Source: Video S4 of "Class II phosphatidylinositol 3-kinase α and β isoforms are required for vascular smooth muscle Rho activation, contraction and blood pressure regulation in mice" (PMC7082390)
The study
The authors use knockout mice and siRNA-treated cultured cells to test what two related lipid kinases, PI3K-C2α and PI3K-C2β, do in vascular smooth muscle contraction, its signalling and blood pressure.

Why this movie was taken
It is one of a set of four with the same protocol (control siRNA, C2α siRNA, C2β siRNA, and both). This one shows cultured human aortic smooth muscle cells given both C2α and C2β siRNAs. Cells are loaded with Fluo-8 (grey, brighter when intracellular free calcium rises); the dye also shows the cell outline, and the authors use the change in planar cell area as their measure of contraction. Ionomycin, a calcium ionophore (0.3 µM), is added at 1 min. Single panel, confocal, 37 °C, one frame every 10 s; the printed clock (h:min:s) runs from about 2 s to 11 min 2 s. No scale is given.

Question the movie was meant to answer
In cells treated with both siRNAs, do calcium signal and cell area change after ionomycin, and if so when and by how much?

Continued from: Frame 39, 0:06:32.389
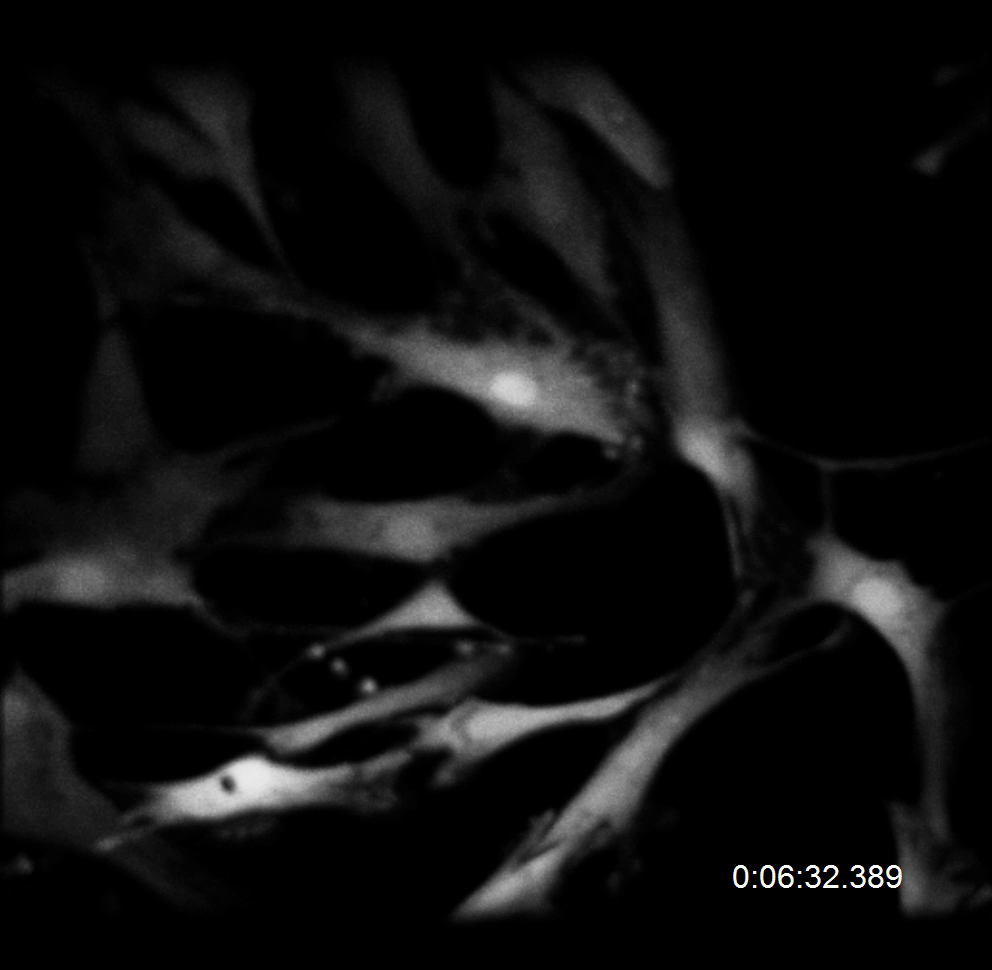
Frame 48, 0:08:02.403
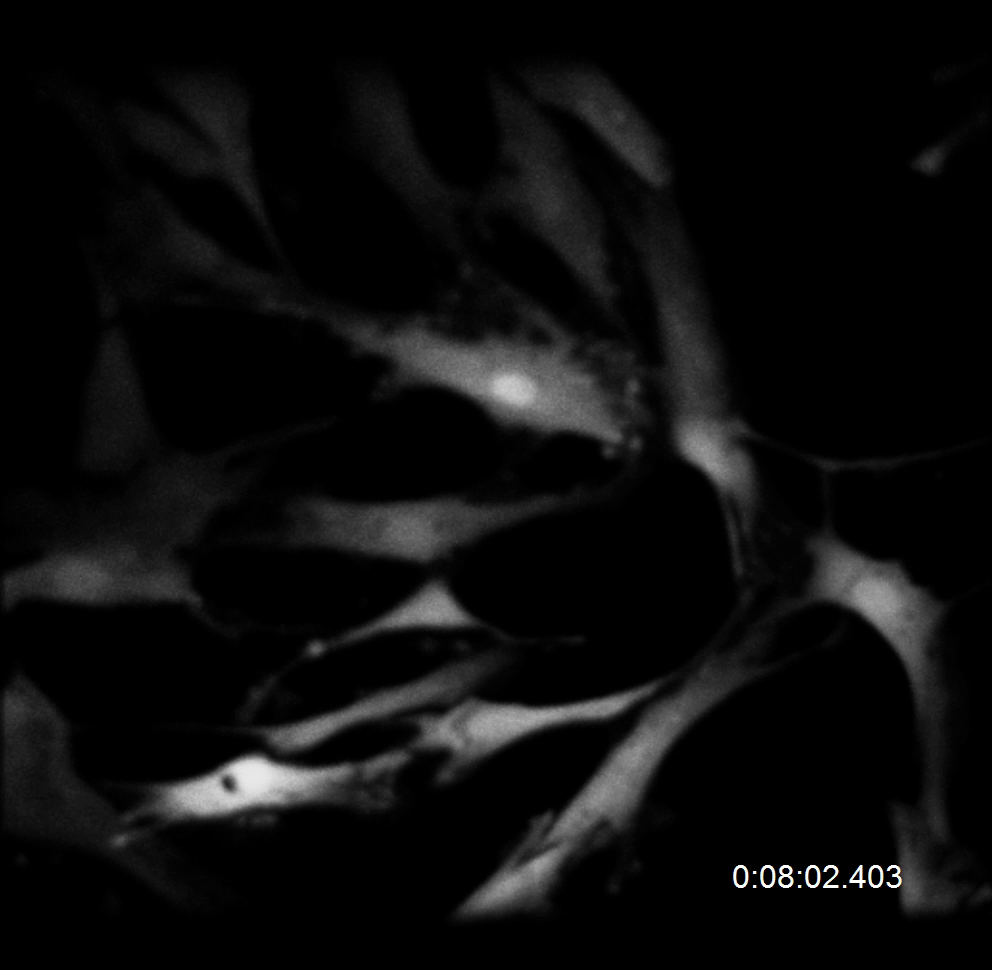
The cells still do not contract seven minutes after the calcium rise, but their weakened fine processes are now failing. The beaded strand below the triangular cell clears within about 30 s, and its pieces have different fates. The sliding middle bead merges into the upper end bead, which swells and elongates as it takes it in, so the upper part of the strand was still a connected tube pulling its contents upward. The lower bead instead shifts slightly toward the thin cell beneath it, dims and is gone over the next 20 s, far faster than the general Fluo-8 fade. It was probably reabsorbed into that cell, although it may have burst or left the confocal plane. Loss of the middle link with its pieces parting in opposite directions fits a strand that broke under tension. The enlarged upper bead then stays in place on the triangular cell's own process.

The bright lower-left cell keeps drawing its tail stump toward its body at a steady, slow pace, and the thin apron along its lower border shrinks into a few bright beads against the body. Residual cortical tension at a freed end could do this, with elastic recoil as an alternative.

Main cell borders and gaps hold while Fluo-8 drifts down without a second rise, so this is loss of processes, not whole-cell shortening.

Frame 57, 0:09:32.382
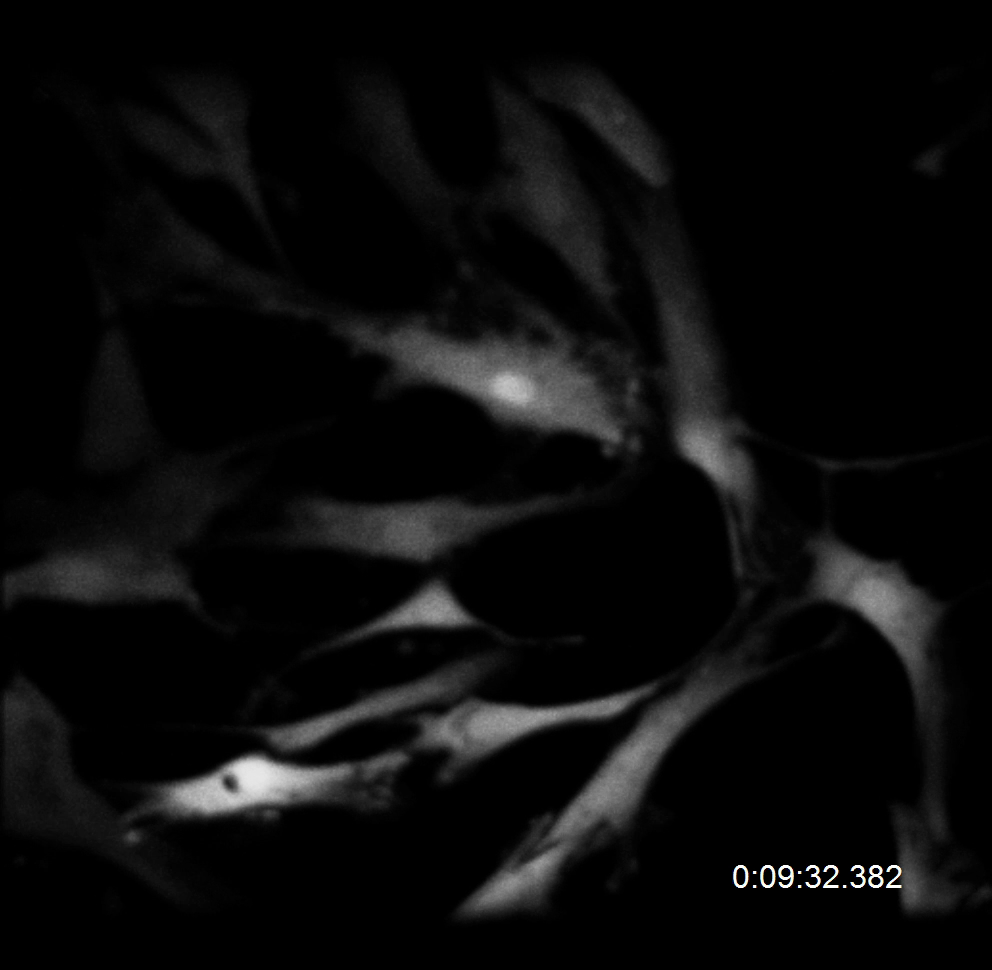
The cells still do not contract eight and a half minutes after the calcium rise, but the triangular cell now loses the bead on its own process. The bead holds its place for about 40 s, then collapses within a single ten-second interval, leaving a faint, elongated thickening that soon levels out, while the thread on either side and the cell body stay put. So sudden a loss with the thread intact suggests the bead drained along the thread or burst; it may also have pinched off and left the confocal plane. General dye fading is far too slow to explain it.

The lower-left cell keeps drawing its tail tip slowly toward its body, and by the end a dark gap separates the rounded tip from the body, as if the tip had pinched off or were held by a thread too thin to see. The apron beneath that cell contracts further into a single small knob. Residual tension at severed or loosened ends would explain both.

Elsewhere, cell borders, gaps and long bridging processes hold. Fluo-8 fades smoothly, without a second rise, and most cells are at or below their pre-drug level, though the lower-left cell is still brighter than it was just before the drug. Any force the cells make is thus too weak to overcome their adhesions, and with calcium this low a late contraction is unlikely.

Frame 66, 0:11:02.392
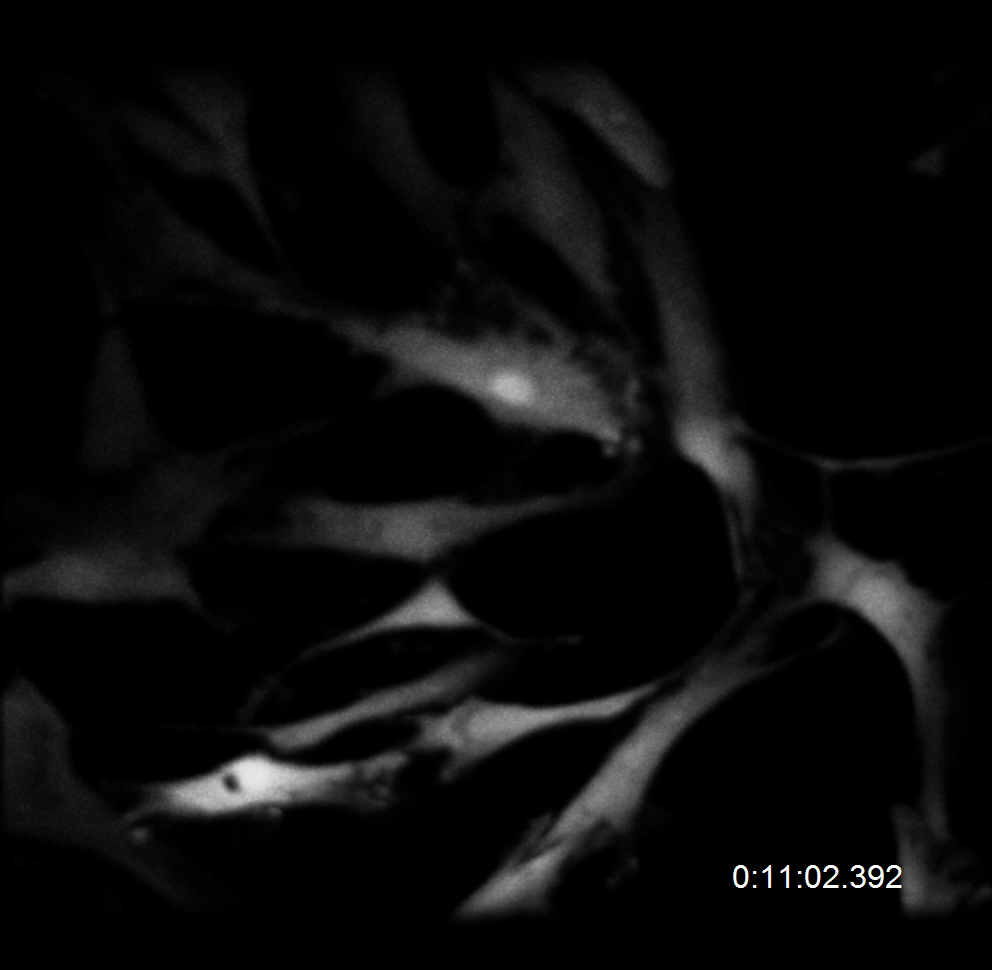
The cells end the recording without contracting, ten minutes after ionomycin raised their calcium. Main cell borders, the gaps between cells and the long bridging processes hold through this last interval. The cells also retain Fluo-8 in sharply bounded bodies, so widespread membrane rupture is unlikely to explain the missing force. The signal only drifts down, with no second rise, and nearly all cells are at or below their pre-drug level; the lower-left cell's bright body is the clearest exception.

Process remodelling is slowing but not over: the triangular cell keeps its shape and threads, while the separated tip of the lower-left cell's tail creeps toward its body almost as fast as before. Some tension or slow elastic recoil therefore persists there.

Across the movie, calcium rises within about ten seconds, but area changes little beyond lost fine processes. In the control-siRNA movie with the same protocol, several cells shorten, round up or break into blobs, so ionomycin can drive shape change in this preparation. The separation here fits weak Rho-dependent restraint of myosin phosphatase, leaving too little phosphorylated myosin. Calcium also stays high for a shorter time here than in that control, so a briefer stimulus to myosin kinase, or firmer adhesion, could contribute.

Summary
In smooth muscle generally, calcium activates myosin light-chain kinase, and phosphorylated myosin pulls on actin. Rho and Rho-kinase sustain force by restraining myosin phosphatase, and other work links PI3K-C2α to Rho kinase and myosin phosphatase in arterial contraction (PMC4991059). Ionomycin bypasses receptors and voltage-gated channels, so it tests the steps after calcium entry.

The doubly siRNA-treated cells kept their shape during baseline. Between 0:52 and 1:02 calcium rose in nearly all of them. Fluo-8 was already falling by 1:32, and cells then lost the signal one after another: thin cells were near their pre-drug level by about 3:30, the elongated upper cell by about 4:50, several thicker cells later, while the lower-left cell held most of its signal. That staggering points to calcium clearance in individual cells, with bleaching adding to it.

Cell bodies never clearly shortened. Fine processes did remodel: the lower-left cell's tail swung sideways from about 1:30, lost its outer part by 6:32 and then slowly drew in; a strand beaded by about 4:50, coarsened, and had parted by about 7:00; one remaining bead collapsed at about 8:50. The calcium rise was thus separated from whole-cell contraction, as expected if Rho-dependent phosphatase restraint is weak.

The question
Largely answered for this field. Calcium signal rises promptly after ionomycin, first seen at 1:02; total Fluo-8 reaches about 2.6 times its level just before, a minimum because bright cells near saturation. By about 2:00 half of the responding area has lost half its rise, and overall brightness is back to baseline by about 6:00.

Planar area changes little. Sampled cell borders typically moved inward by about 0.1% of the field width by 11:02, and about 5% of them moved by more than 0.8%. The same measure gives about 15% in the control-siRNA movie, where about a third of the borders could no longer be found, against about a tenth here; several control cells visibly shorten, round up or fragment. A threshold-based area would count dimming edges as shrinkage. The movie therefore shows calcium rising without clear contraction where the control changes shape. But calcium stays high for longer in the control (half-fall near 5:00), the C2α and C2β movies also show some retraction and blebbing, and each condition is one field. Assigning the effect to loss of the kinases needs many cells, matched calcium and knockdown measurements.

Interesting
Nuclear signal: in the lower spindle cell the nucleus is darker than the neck cytoplasm before ionomycin and brighter afterwards, and it stays so to the end although overall signal falls. The elongated upper cell's nucleus instead loses contrast by 4:50. Nuclear calcium may rise and recover differently between cells, or dye may redistribute. Sure of the pattern, less of the cause; test with nuclear and cytosolic ratiometric sensors.

Beading: a thin process pearls, coarsens and parts while nearby cell bodies hold; one bead merges into its neighbour. Beads also appear in the control and single-siRNA movies, so beading does not need the double knockdown. Calcium may weaken the cytoskeleton locally. Confident about beading, unsure of mechanism; image actin, microtubules and membrane with a calpain inhibitor, and without ionomycin.

Lower-left cell: it loses its tail and draws in the stump, yet its body stays in place and keeps most of its Fluo-8 signal while its neighbours fade. Sustained calcium and some tension may remain there without whole-cell shortening, although dye loading, saturation and elastic recoil could suffice. Fairly sure of the retraction; test with traction force microscopy, laser cutting and myosin or Rho-kinase inhibitors.

